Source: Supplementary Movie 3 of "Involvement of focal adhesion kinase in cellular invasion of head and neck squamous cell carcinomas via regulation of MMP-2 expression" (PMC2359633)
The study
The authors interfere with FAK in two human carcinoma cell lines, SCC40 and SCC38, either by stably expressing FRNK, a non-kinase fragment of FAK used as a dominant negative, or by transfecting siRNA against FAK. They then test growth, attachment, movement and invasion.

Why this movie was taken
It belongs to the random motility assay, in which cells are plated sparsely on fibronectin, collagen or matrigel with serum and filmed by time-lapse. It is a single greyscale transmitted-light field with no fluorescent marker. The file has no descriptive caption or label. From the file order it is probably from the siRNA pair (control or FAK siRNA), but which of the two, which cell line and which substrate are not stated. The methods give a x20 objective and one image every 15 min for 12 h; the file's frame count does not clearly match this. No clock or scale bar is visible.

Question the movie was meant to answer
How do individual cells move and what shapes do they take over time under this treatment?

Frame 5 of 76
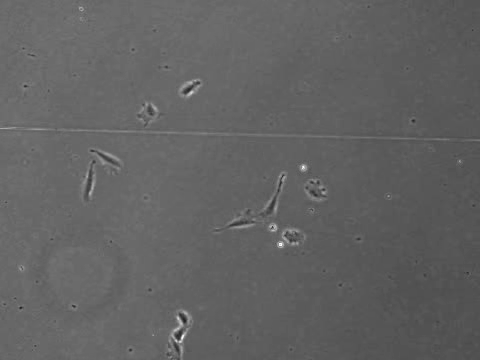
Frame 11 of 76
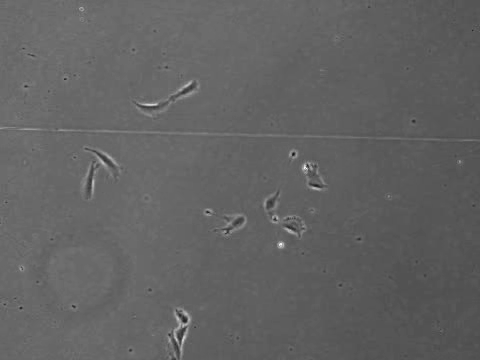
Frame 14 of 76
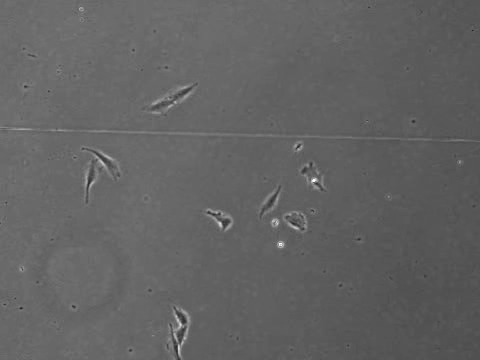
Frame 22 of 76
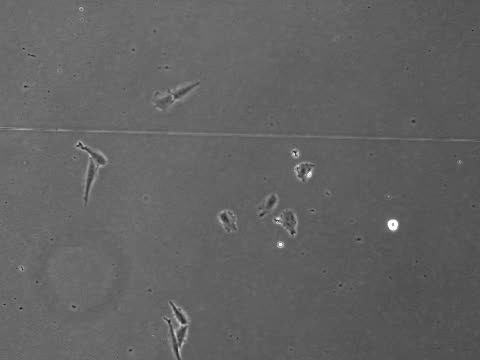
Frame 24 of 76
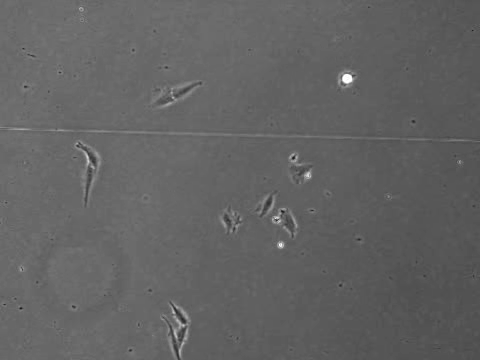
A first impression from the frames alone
Tips advance or stay pinned while bodies lag, and pieces are left behind in several cells. Frames show the same sequence in at least three cells: a long process thins to a thread, the thread disappears, and a small piece is left (about frames 7-11, 33-43 and 41-46). A speck also remains where the left central cell withdrew a prong (frames 58-62). It is established that migrating cells can tear and leave adhesive residue when contractility exceeds membrane strength before adhesions release. I infer that repeated tearing in one sparse field reflects a general mismatch between adhesion release and contraction, not one unlucky cell. The treatment is unknown, so no link to FAK can be drawn.

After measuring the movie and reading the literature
Crawling cancer cells tear off stuck pieces
In sparse cultures of head-and-neck cancer cells, 8 cells seen in four movies stretched until a thin thread broke, leaving 11 pieces behind; most small pieces then stayed put, and one large piece broke up.

The cause of this tearing could not be tested. These are grey movies without adhesion, membrane or nuclear markers, no inhibitor was used, and the movies carry no treatment labels. What can be established is the event itself.

The reported sequence is real. Across all four movies, 8 of about 44 cells stretched, thinned to a thread and lost 11 pieces: six pieces from 4 of about 12 cells in this movie, and five from 4 of about 32 in the others. The difference is not significant (p=0.18). One Movie 2 cell lost both ends almost together. A scan for newly appeared small objects added no further tear among the sites inspected.

In the centre of the field, one cell's tip advances while its body stays behind, and the tip remains as a compact piece. It wanders early and is then fixed. The same is true of small remnants generally: 7 of 7 followed late stayed within 3.6 px. The left central cell sheds a tip at frames 41-43, earlier than first reported, touches it again, and leaves it a second time with a newly formed speck.

One tear is different. At frame 45 a cell loses its broad advancing front. The lost lump later becomes four or five bodies, while the parent stays active. This is one piece of 11. Dying breakup explains it as well as active movement. A middle bead from the same thread moved about 13 px, but its identity after frame 51 is uncertain, so I do not claim prolonged crawling.

Against inevitable tearing, one beaded prong was pulled back whole and most cells did not tear. The upper-right piece vanished by frame 48.

The best explanation is that tips hold while bodies retract or move the other way until the neck breaks. Adhesion and contraction are inferred. Hidden tethers and migrasome-like residue remain possible for the smallest specks. The first reader's general mismatch is narrowed to a minority of cells, and no FAK link is supported.

The paper says FAK-siRNA cells fail to release trailing edges or move in opposite directions. Figure 5 plots only speed, and I found no mention of shed pieces. The nearest paper opened describes cells torn by multiple leading edges; migrasomes and moving enucleated cells are also known. What remains new is a counted carcinoma example, not a principle.

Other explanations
(a) Tether too thin to see: about 15% for any one piece. For: faint threads persist in event 4, and early dumbbell movement could be on a tether. Against: seven remnants do not move as their cells leave.
(b) Migrasomes or retraction-fibre residue: about 35% for the smallest specks. Against for the lump: it contains the broad front of a cell; size in micrometres unknown.
(c) Late division: about 5% for the largest tear; no rounding before it and very unequal parts. A real division is visible in Movie 1, f21-33, one daughter of which later tears.
(d) Cell death: about 10% as cause of the tear. The lump's rounded bodies do look like dying cytoplasm, so death of the lump after tearing is as likely as active movement.
(e) Debris: excluded for pieces seen forming. A floating speck at (179,200) in f33 is unrelated; the spot is blank at f37-38 before the cell tip arrives at f41. A free round body near (156,314) was not counted.
(f) Compression or repeated frames: repeats exist but create no event.
(g) FAK effect: not testable; no significant difference, p=0.18.

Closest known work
NEAREST OPENED: PMC2645504, a cytofission model whose introduction cites large multinucleate cells torn into fragments by multiple leading edges, and moving keratocyte fragments. Same: opposing ends tear a cell. Different: other cell types, and a model. Left as new: only a counted example in squamous carcinoma cells.
PMC11187097 (opened): migrasomes, 0.5-3 um vesicles on retraction fibres that break; same leaving of material, smaller.
PMC12341899 (opened): enucleated amoebae move; cites enucleated fibroblasts and endothelial cells migrating on flat surfaces. There enucleation was experimental.
PMC2359633 (source, opened): unreleased trailing edges; no pieces.
PMC5674152 (abstract only): migrasomes detach when fibres break.
PMC9195050: could not be opened.
Fibroblast tail tearing is established knowledge recalled, not located here.

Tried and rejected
Texture segmentation merged pieces with neighbours, so a tighter mask was used; frames where it still merged were excluded. The bead track with a wide search radius was rejected as unreliable, and the claim that the bead keeps moving for hours is withdrawn. Fraction of cell area lost not measurable because two cells touch. Treatment comparison tried and not significant (p=0.18; cells counted by eye, pieces within one field not independent). The scan for missed tears found none, but it only detects remnants present at the end and not every candidate was inspected. Ten literature searches found no direct report in squamous carcinoma; title and abstract matching is weak, so this is not evidence of novelty.

